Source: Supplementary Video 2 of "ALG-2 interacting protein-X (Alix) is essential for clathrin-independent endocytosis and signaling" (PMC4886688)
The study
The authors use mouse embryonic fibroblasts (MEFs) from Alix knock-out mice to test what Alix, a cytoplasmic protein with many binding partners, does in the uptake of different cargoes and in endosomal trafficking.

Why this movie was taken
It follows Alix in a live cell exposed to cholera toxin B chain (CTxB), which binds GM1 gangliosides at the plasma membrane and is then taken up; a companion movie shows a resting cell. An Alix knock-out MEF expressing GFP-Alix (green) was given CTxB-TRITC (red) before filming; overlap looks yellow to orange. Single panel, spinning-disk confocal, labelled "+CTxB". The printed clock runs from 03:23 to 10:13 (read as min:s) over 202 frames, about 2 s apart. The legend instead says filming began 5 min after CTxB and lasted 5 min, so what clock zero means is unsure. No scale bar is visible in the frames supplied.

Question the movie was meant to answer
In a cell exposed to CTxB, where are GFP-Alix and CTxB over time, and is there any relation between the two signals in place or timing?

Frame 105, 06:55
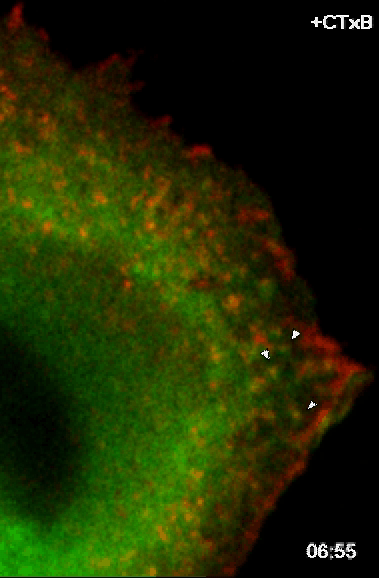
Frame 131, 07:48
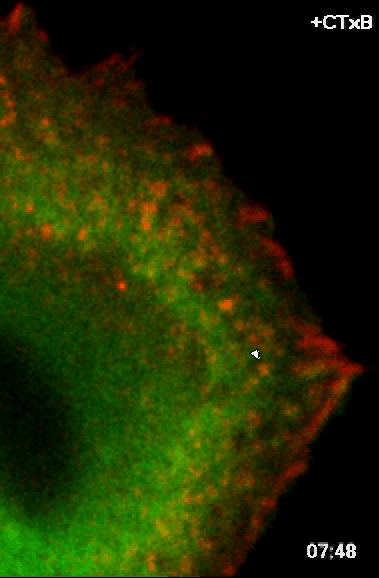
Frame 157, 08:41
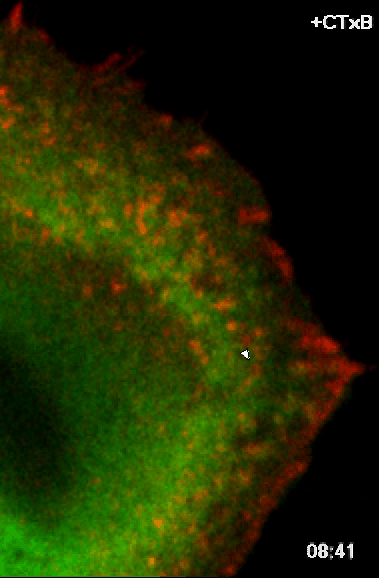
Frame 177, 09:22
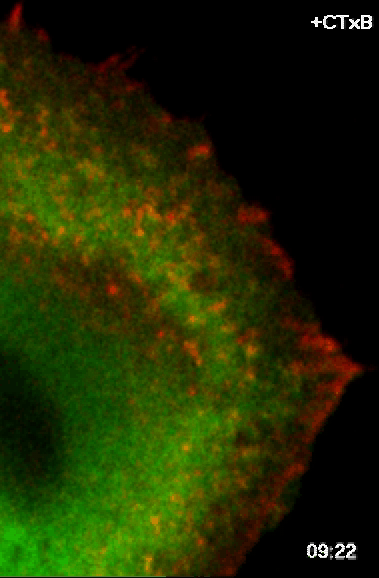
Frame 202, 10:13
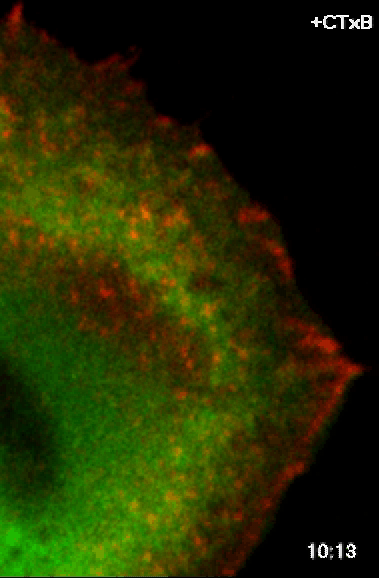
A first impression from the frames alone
A CTxB-rich crescent emerges that excludes GFP-Alix, while the dim cytoplasm beside it keeps its Alix. Seen: late in the movie a crescent of diffuse and punctate CTxB becomes distinct on the inner side of the belt while Alix there drops, so it separates from an evenly Alix-containing region next to it. It holds the long-lived bright punctum and small strands. Inference: this could be recycling or Golgi-region membrane receiving CTxB, packed densely enough to exclude cytosol. Falling cytosolic Alix argues against simple thickening, which should raise both signals. A slow change in focal plane could bring an organelle-dense layer into view.

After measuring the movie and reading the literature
A dark Alix band opens beside cell centre
In the one cell filmed, a band just inside the bright Alix ring loses about 40% of its Alix signal late in the movie and looks red mainly because the green falls; one optical plane cannot tell whether membranes push Alix out or the slice through the cell changes.

First, what could not be tested: one plane, one cell, no cytosolic or organelle marker. Whether the Alix-poor crescent forms, or merely comes into the optical slice, cannot be decided here.

The observation is sound in that cell (1 of 1 with CTxB). Just inside the Alix-rich belt, green rises from 46 to 62 by frame 96, then drops to 37, while the belt and neighbouring dim region nearly hold. Five shifted copies of the region behave the same way, and three of three strips across it show the deepening dip, unlike one southern control. Video 1 is apparently the same cell before toxin and shows no such dip, but is too short to be a control.

'CTxB-rich' needs narrowing. Red rises throughout the interior; the crescent gains no more than the belt or south interior and stays dimmer than the belt, though brighter than the dim region. It turns red mainly because green leaves. Green loss and red gain barely match pixel by pixel (r=-0.22), although pixels losing green do end with more red (r=-0.76).

A changing optical section leads at about 50%. The dark interior shrinks steadily, and a fixed region in it brightens as the crescent dims, with nearby turning points. Several measurements cut against this. The mirror is only borderline against randomised traces (p=0.05, one of six regions). The dark area shrinks while the crescent both brightens and dims, so one steady drift is not enough. The belt-edge slope I first relied on was not independent, and a contrast-free width does not turn with the crescent. The rim stays sharp and in place, so rigid drift is unlikely; reshaping of the thick centre remains possible.

A real perinuclear zone that excludes cytosol has about 35%. The source itself shows CTxB beside nuclei after 5 min in wt MEFs (Fig. 4a) and in rescued cells (Fig. 6a), and at the Golgi after 30 min. Red texture in this cell moves inward, about 42 px in the belt-crescent window against 18 px for green. Passage through recycling endosomes is established. Membrane seen face-on is a third reading.

So juxtanuclear CTxB is not new. What is left is a local, late loss of GFP-Alix, seen once and not described in the text or figures I opened. Organelle-dense regions holding less cytosolic protein are an expected kind of thing (established knowledge; my searches found no direct match). A timed z-stack with free mCherry and Rab11 or Golgi markers would settle it: a band already present in an adjacent plane before frame 96 means only the view changed.

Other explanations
1. A perinuclear recycling or Golgi-adjacent zone really gathers in a fixed plane and keeps cytosol out (about 35%). For: source Fig. 4a shows CTxB beside nuclei after only 5 min of uptake in wt MEFs, and Fig. 6a in Alix-rescued cells; red texture in the belt-plus-crescent window moves inward about 42 px against 18 px for green; crescent red puncta rise from 0.5 to 3.0 per 1000 px, partly because red brightens under a fixed threshold; edge sharpness is stable. Against: red gain is not specific to the crescent; green loss and red gain are nearly uncorrelated across interior pixels (r=-0.22 for frames 96-191); fine red and green detail inside it are positively correlated (0.35). These do not exclude exclusion by unlabelled organelles or below resolution. Pixels that lose green do tend to have higher red at the end (r=-0.76), which favours this rival, though both follow the radial gradient. 2. Plasma membrane or a fold seen face-on (about 12%). For: high R/G is otherwise mainly at the rim; inward flow in 4 of 4 interior windows. Against: strands and puncta inside, belt fixed. 3. Selective Alix loss rather than general cytosol (about 2%): untestable here. 4. Bleaching, crosstalk or display scaling (about 1%): belt green steady, red near zero in Video 1.

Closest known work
PMC4886688 (source, opened) is nearest: same cells and probe, juxtanuclear CTxB at 5 min and Golgi CTxB at 30 min; left over is the local loss of GFP-Alix over time, in one cell. PMC3704519 (opened passages): CTxB passes through recycling endosomes before the Golgi in COS-1 cells; no Alix or cytosol exclusion. PMC3153193 and PMC8402489 (opened passages): reviews of the CTxB route; the passages read mention no Alix-poor zone. PMC7725609 (opened passages): CTxB endocytosis in MEFs, no such zone in the passages read. PMC11054894 (abstract only): B5 toxoid in medial/trans-Golgi. Searches on cytosol exclusion, focal or nuclear artefacts and Alix-depleted compartments gave no direct match.

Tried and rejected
Rejected: bleaching, saturation, repeated frames, crosstalk, lateral drift. Withdrawn: belt-edge slope as independent focus evidence, because it includes crescent brightness; contrast-free width does not turn at frame 96. Weakened: the mirror correlation, p=0.05 and one of six regions. Uninformative: frame-to-frame correlations, positive everywhere from shared flicker. The earlier label 'artefact' is withdrawn: a geometric cause leads but was not shown. Registration failed on a software argument and was redone. Scale not assigned; noise is correlated (0.79 at 1 px), suggesting resampling or compression.

